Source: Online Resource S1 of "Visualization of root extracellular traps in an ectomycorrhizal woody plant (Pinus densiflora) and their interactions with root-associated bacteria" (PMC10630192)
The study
The authors germinate surface-sterilised Japanese red pine seeds aseptically in darkness (25 °C, mainly 4-5 days, roots under 2 cm), and use microscopy and stains to examine the root cap, its root-associated cap-derived cells (border cells and border-like cells) and mucilage, together called root extracellular traps. They also test interactions with rhizobacteria.

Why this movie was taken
It is part of the basic description of the primary root tip. A root tip that had not had the overnight swelling treatment on wet filter paper is immersed in liquid on a slide. Single bright-field panel with black side bars; the root is the dark body entering from the right, its tip pointing left. It looks unstained, but the exact liquid is not certain. No fluorescent marker, bacteria, printed clock or scale bar; playback speed is not stated.

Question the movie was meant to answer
What, if anything, changes at the tip and along the sides of the root in liquid, where, and in what form?

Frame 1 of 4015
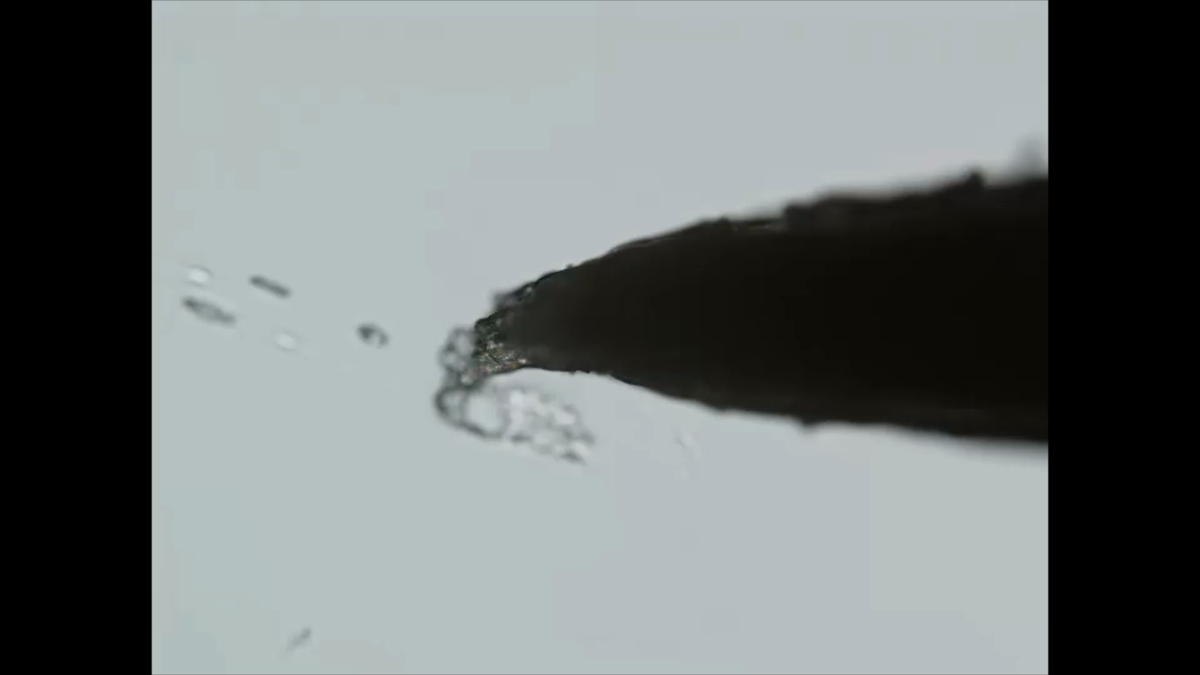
The root tip of a young pine seedling is sheathed by a root cap, whose inner cells divide and push older cells outward to the surface. In roots generally, enzymes loosen the pectin-rich middle lamella between these outer cells, so they separate either singly, as border cells, or in attached files and sheets, as border-like cells. Secreted polysaccharide mucilage swells in water and holds or spreads them. Together they form the root extracellular trap, which in other plants lubricates the tip and intercepts microbes. Immersion without prior swelling asks whether water alone releases this material, and whether release comes from the apex or the flanks.

Detachment has already begun at the apex. The root body is too thick to transmit light, but the extreme tip thins into a loose, translucent group of cells, and a connected sheet hangs from it, folded back beside one flank, which fits border-like cells still joined by their walls. A few separate, elongated bodies lie ahead of the tip and are probably single released cells, possibly freed during mounting. The flanks are mostly smooth, with small bumps that may be loosening cap cells. Unstained mucilage would be nearly invisible here, so its extent cannot be judged.

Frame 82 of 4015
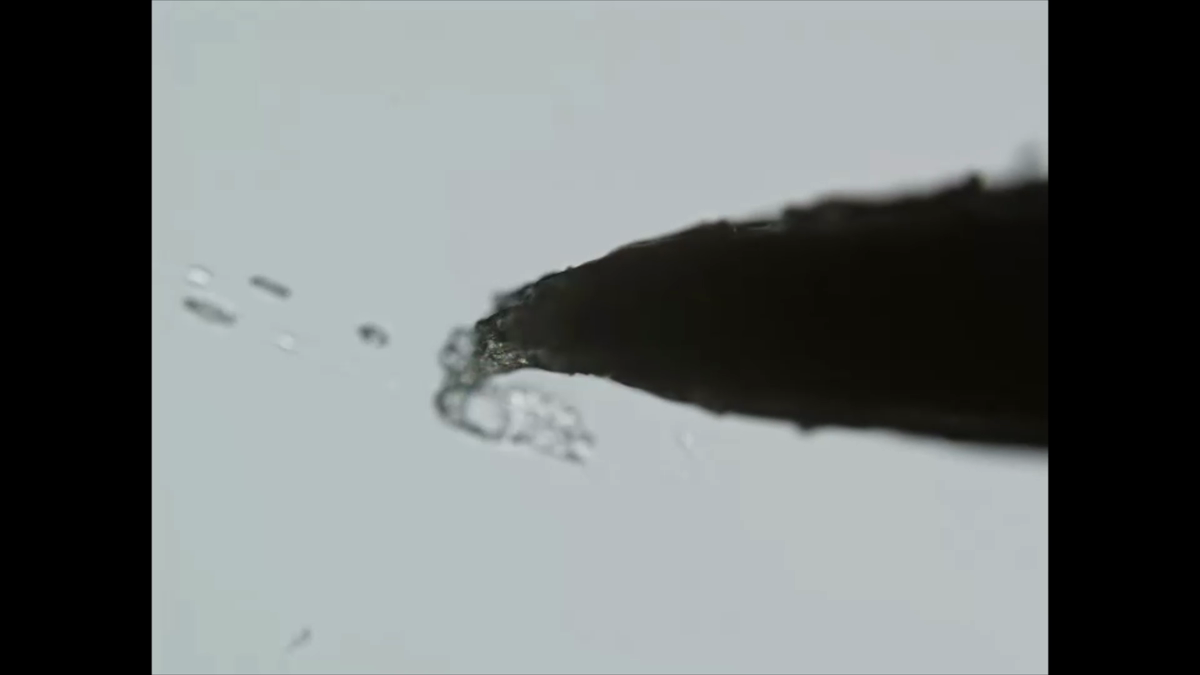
The root cap releases no further cells over this short stretch. The folded sheet stays joined to the apex with its cell outlines and curl nearly unchanged, so its remaining wall contacts and any mucilage around it are holding. The separate cells ahead of the tip keep their positions and orientations, which means no flow is carrying them; they may be resting on the slide or held in mucilage too transparent to see.

Farther back, the whole root tilts very slightly while the apex stays put. Both edges shift the same way, toward the flank where the sheet hangs, by about 3% of the root's width. Swelling of the outer layers would push the two flanks apart, so this is the root settling or being nudged. The bumps along both flanks keep their shapes, so there is no sign yet of cells peeling away there. Nothing in the view shows whether liquid has reached the root, so this stillness cannot be read as its response to immersion.

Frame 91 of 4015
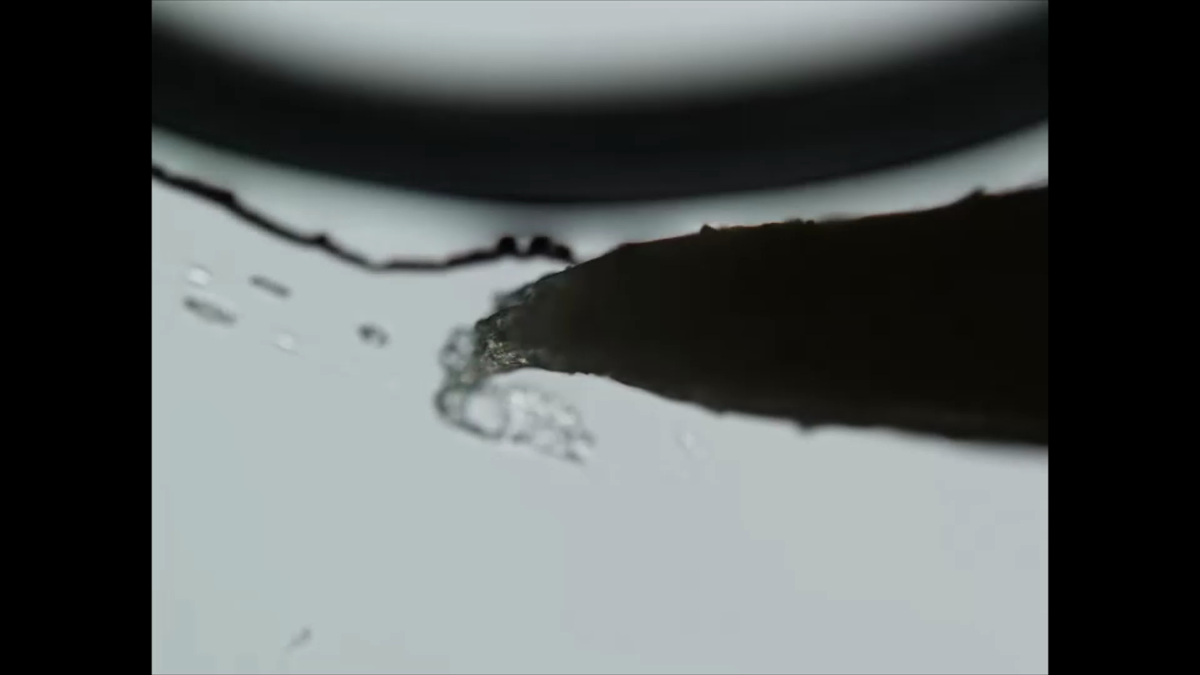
The root is probably only now being wetted. A liquid edge has arrived abruptly along one flank, with an irregular, pinned front ending just behind the apex and a thick dark rim beyond it, as a drop's curved surface would bend light away. An air bubble's rim in existing liquid is a less likely alternative. If so, everything before this moment is a pre-immersion baseline.

On the wetted flank, the ragged outline becomes smoother within a few frames and some projections change shape or disappear from profile. That is too fast for cells to loosen new walls; more likely capillary forces flattened or shifted loose surface cells, or tilted the root slightly. The apical sheet and the separate cells ahead, still on the other side of the front, have not moved, so they appear to be resting on the slide. Any hydration of mucilage is not yet visible.

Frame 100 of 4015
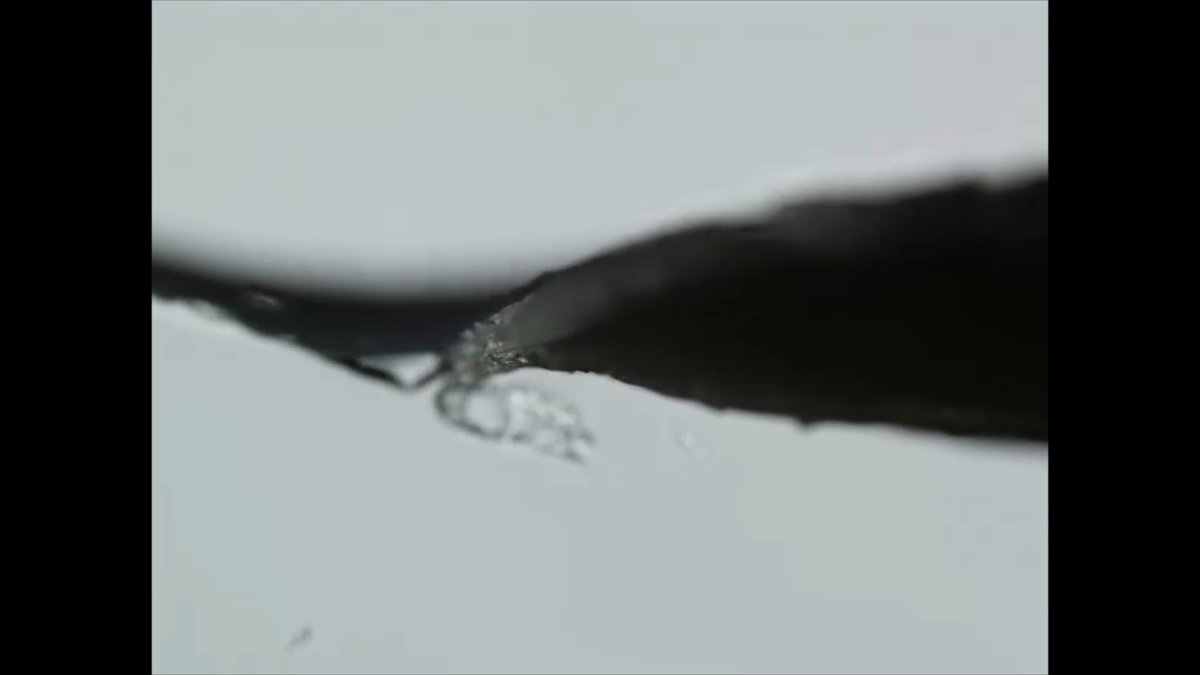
Liquid is spreading over the root cap, and the loose cells at the apex now appear to hold its edge. The front swept quickly down to the tip and then nearly stopped, anchored where the frayed cap cells meet the slide. This supports wetting and weakens the bubble alternative. Rough, hydrophilic walls and any mucilage between them would probably pin a contact line this way.

The wetted flank of the cap now transmits some light as a grey wedge, and its outline is smoother and softer. Water filling air gaps between surface cells would reduce scattering within moments; a liquid film or curved meniscus could contribute, so this is not evidence of swelling or mucilage release.

Two of the separate cells remain recognisable near their former places at the front, so they seem to adhere to the slide; the third is hidden or displaced. The folded sheet and opposite flank, apparently still dry, are unchanged. No new cell release is visible.

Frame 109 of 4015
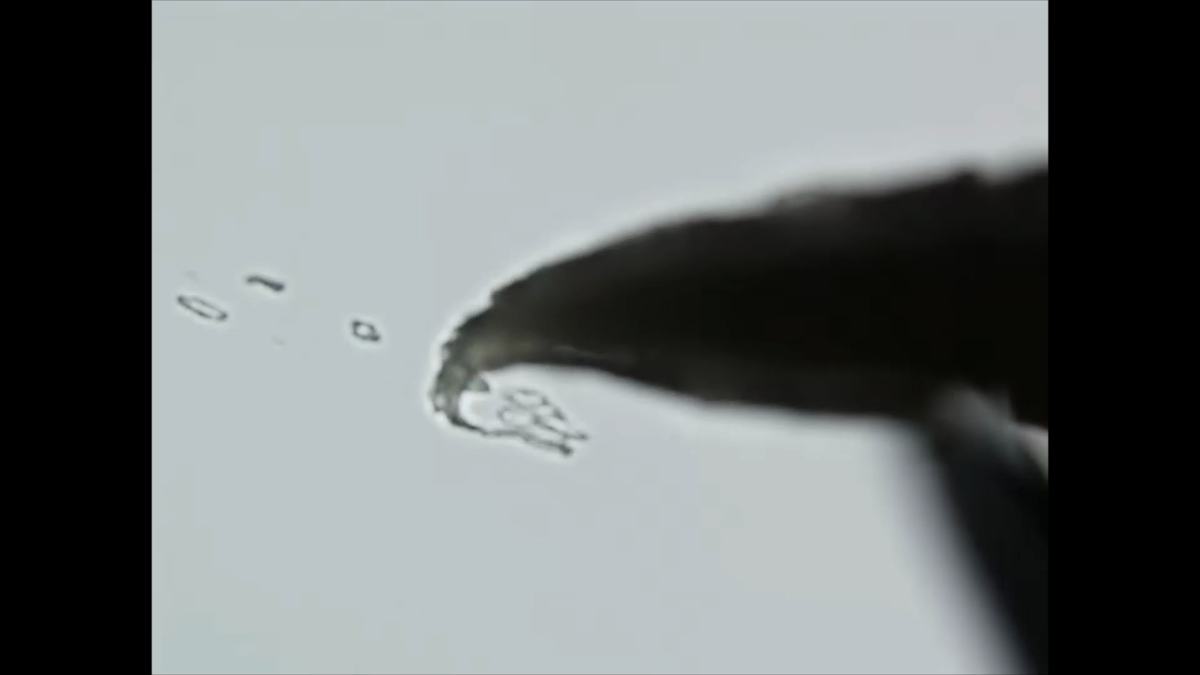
The liquid has now engulfed the apex and jumped to the opposite flank, so the cap, the folded sheet and the separate cells are all immersed. The front came off the frayed cap cells within a few frames, then slowed against that flank farther back, where its dark rim now stands. This marks the real start of the immersion test for the apex.

The border-like cells withstand this passage: the sheet remains joined to the apex in nearly the same fold, so its wall contacts, perhaps with mucilage, resist capillary pull. Its outlines are thinner and paler, as expected when water replaces air around the walls, rather than a sign of wall breakdown. All three separate cells are visible near their original places, so the one I thought hidden or displaced was only hidden, and all probably adhere to the slide.

The grey wedge has gone, so it was mainly a meniscus effect, not lasting clearing of cap tissue. Small bumps on the newly wetted flank no longer stand out, perhaps flattened or defocused. No new release or swelling is evident.

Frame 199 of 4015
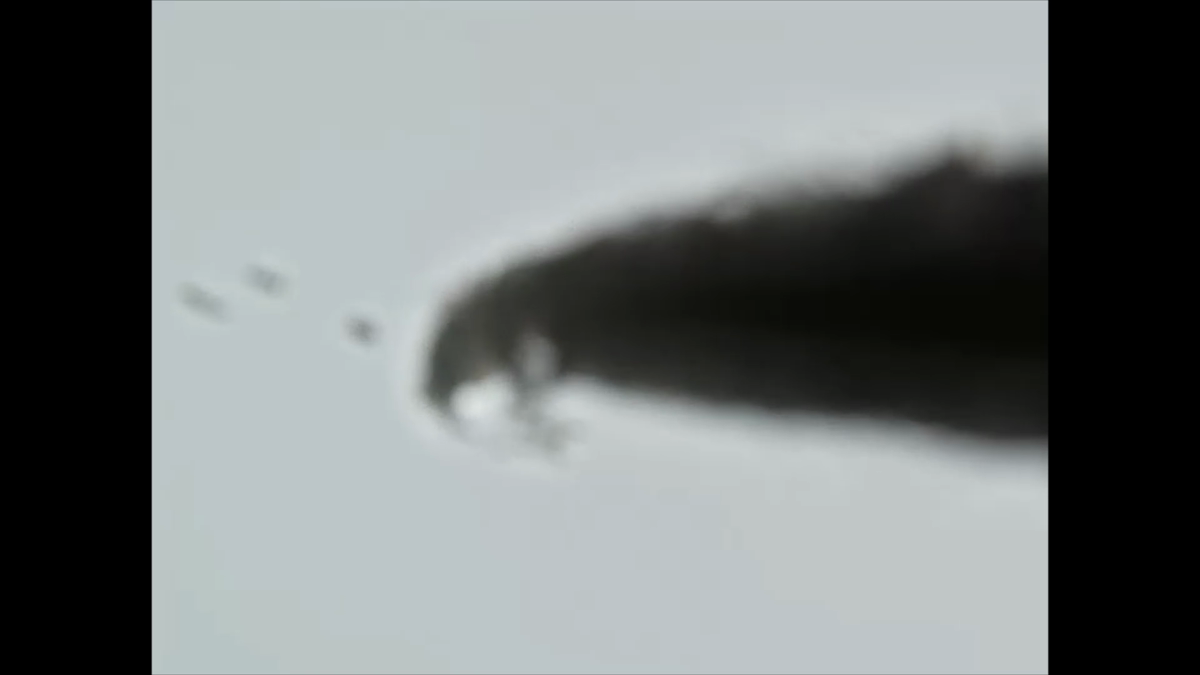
The root is now immersed along its visible length, and the first loose material shows along its flank. On the side wetted first, pale wisps with faint outlines stand off the surface behind the cap and become slightly clearer before focus is lost. They are probably files or sheets of border-like cells lifting as their walls and mucilage hydrate, though water may simply have floated out cells that were already loose.

The folded sheet starts to come apart where it lies. The strand that tied it to the curled cap cells becomes interrupted, and its net of joined outlines breaks up into shorter, slender pieces. Water probably weakens contacts between cells that were already loosened, although part of the change could be the focal plane rising. Neither the pieces nor the three separate cells travel, so no burst of release occurs.

Beside the sheet, a round, dark-rimmed body with a bright core appears against the cap, enlarges, then holds its size. This is probably air displaced from spaces between cap cells and held on the rough surface, not a swelling cell. The cap beside it looks fuller, which could be early hydration or settling of the root. The final blurring is a focus change, so the rounder tip is not proof of swelling.

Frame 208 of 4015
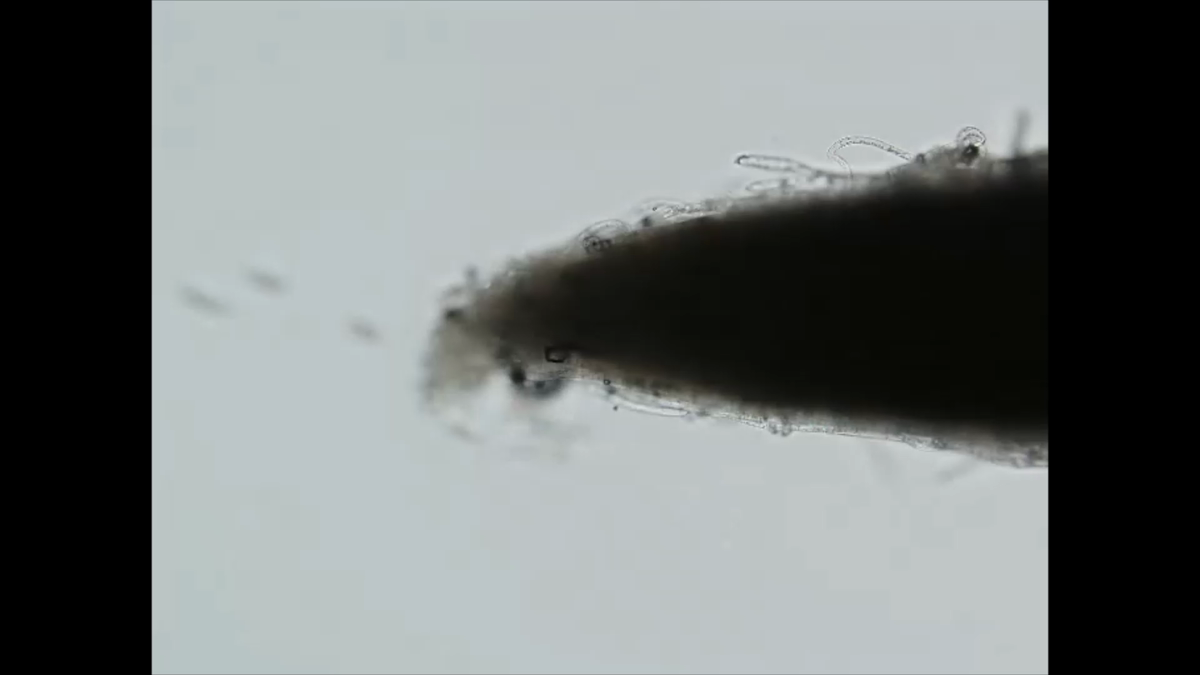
The flanks of the immersed root carry many elongated, transparent cells, most likely border-like cells detaching from the cap's sides. The focus sweeps from the slide surface up to the root's side profile, so these cells come into view within a few frames and cannot all have formed then. On the flank wetted first, several arch or coil outward with one end still against the root, which resolves the earlier wisps. On the opposite flank they mostly lie flat, as long strips. Outward bending would fit uneven water uptake and partial loss of wall contact, but no bending is caught here. Root hairs are a less likely alternative, given the curling and the position close to the cap.

When the slide surface is briefly sharp, the former sheet appears as several separate slender pieces, with a clear gap between them and the curled cap cells that carried it. The apex is ragged again at that moment, so its rounding was purely optical. The pieces and the three free cells keep their places near the slide. Several small dark round bodies now dot the cap beside the large one, and their thick dark rims support air trapped between the cap's cells.

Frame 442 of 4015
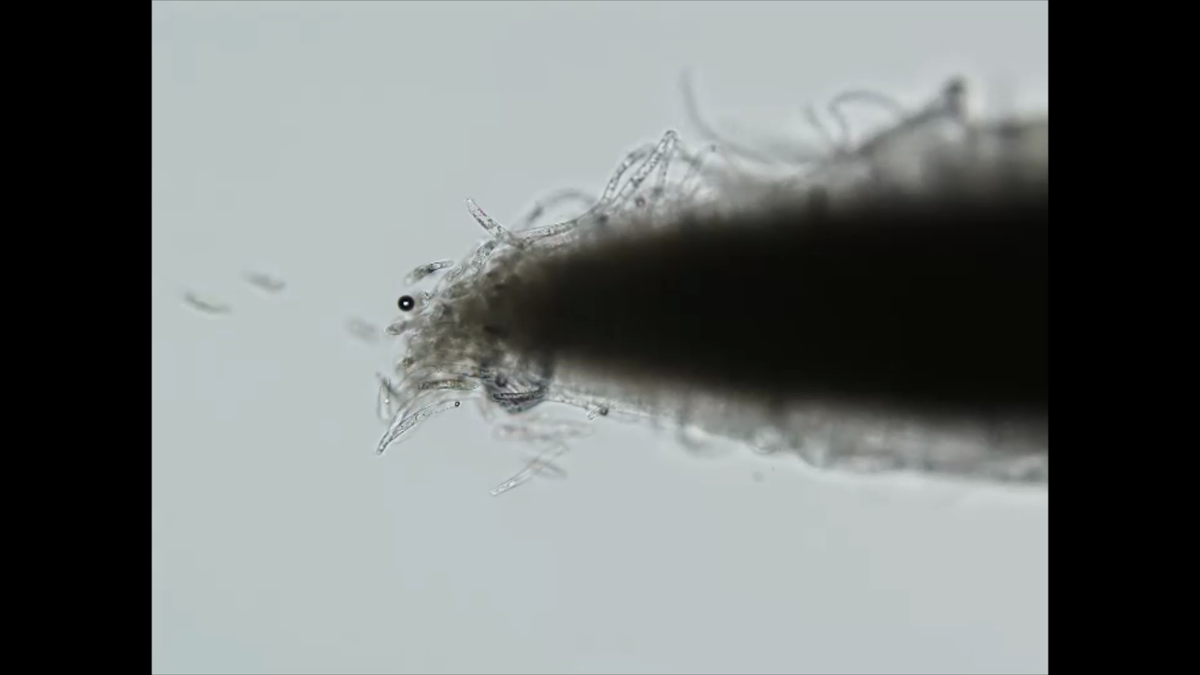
The outer cells of the root cap are now visibly spreading into the liquid, the first directly seen movement of the trap itself. Border-like cells on the first-wetted flank rise steadily into taller arches, one beside the apex swings outward, and the curled cells at the apex that once carried the sheet uncurl and fan forward. The sheet's own slender cells do not follow; they stay near the slide beside the bubble, so they have parted from the cap. The cells that do move nearly all keep one end attached, so theirs is unfolding rather than shedding.

The cap edge also advances, carrying a small dark-rimmed body, probably an air bubble, toward the nearest free cell, quickly at first and then more slowly. The free cells stay in place, ruling out drift of the whole view. Hydrating pectin and mucilage, plus water uptake by collapsed cells, would push cells apart this way; mucilage itself remains unseen.

Both flanks gain a broader translucent margin as cells lift away, although defocus exaggerates it. The liquid therefore expands cells already loosened, at apex and flanks alike.

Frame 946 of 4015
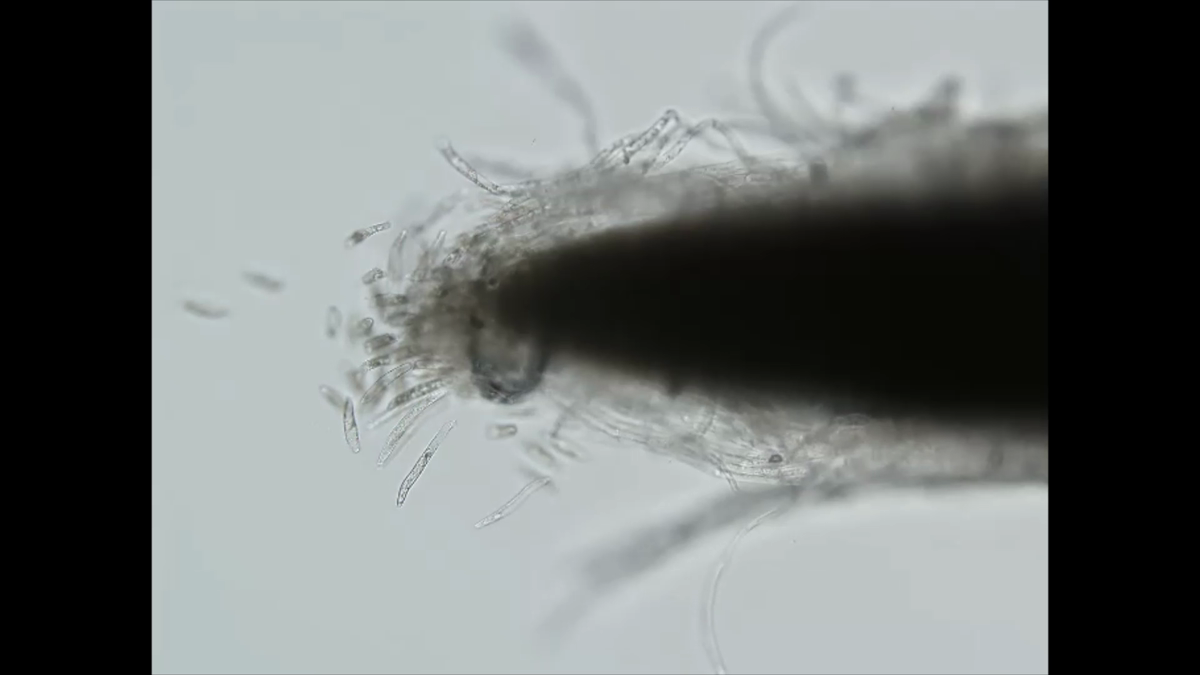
The root cap now sheds cells, moving beyond the unfolding I described earlier. At the apex, the crowded mass steadily fans apart into single elongated cells with clear gaps between them; several have lost visible contact with the cap. They move outward in a roughly radial order instead of scattering, which suggests that swelling, invisible mucilage pushes and holds them. The two most distant free cells stay put, arguing against a general current, while the nearest appears to be pushed ahead.

The flanks release connected material instead. On the later-wetted side, a broad sheet or bundle peels away comparatively abruptly, then swings outward more slowly with its rear end attached, and a long, thin file follows. A similar file springs from the opposite flank and rotates outward. Hydration probably bends these strips until weakened wall contacts give way, while side-to-side or end-to-end junctions hold. Granular contents in many apical cells suggest that they remain intact, though viability is untested.

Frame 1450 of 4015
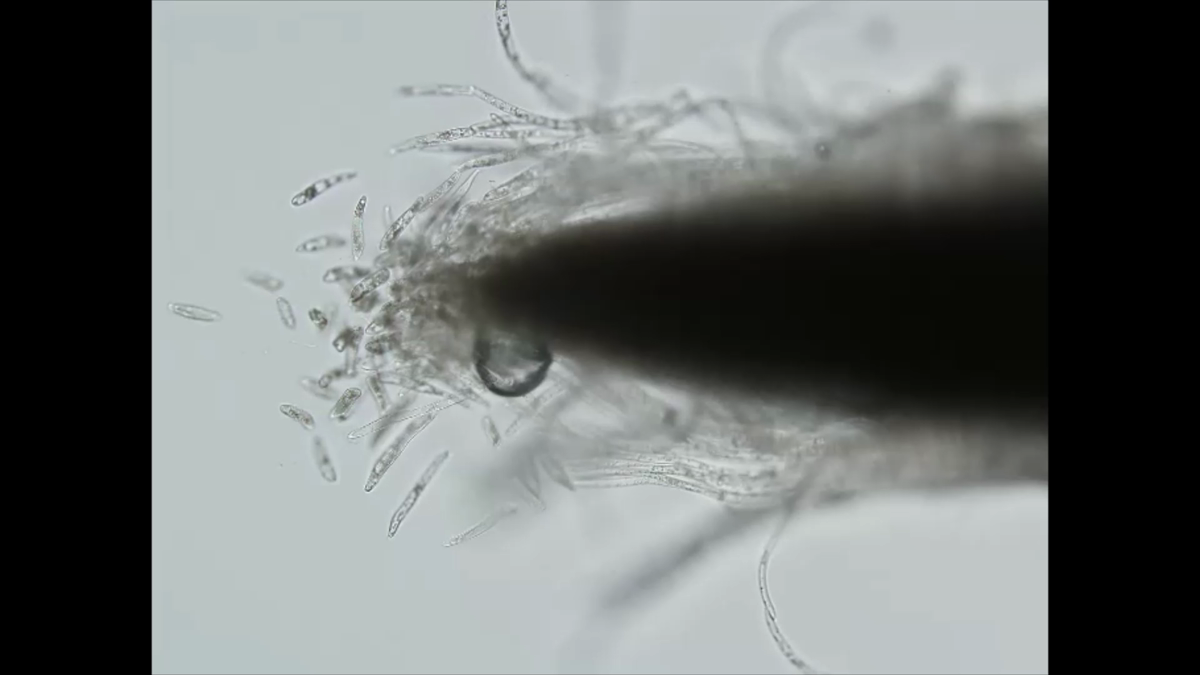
The trap keeps expanding, with a clear division of form: mostly single cells around the apex, connected files and sheets along both flanks. The apical cells move outward at a fairly steady pace, widening their gaps while roughly keeping their order. A still-hydrating, invisible mucilage probably pushes and holds them. The outermost free cell edges outward too, while its neighbour stays put and is nearly reached by an advancing cell, as if one has been nudged loose and the other still adheres to the slide.

On the first-wetted flank, the projecting file swings away from the apex as further files lift out beneath it and splay forward. On the other flank, the long file swings rearward and a sheet frays into separate cell ends, so side contacts fail before basal ones. Files on opposite flanks turning rearward while apical cells move forward fits expansion from the cap better than one-way flow. The root tip itself leans slightly toward the first-wetted flank, both its edges shifting together while the root farther back hardly moves; uneven expansion of the trap may be pushing it. A hazy mass near the bubble is probably another sheet out of focus.

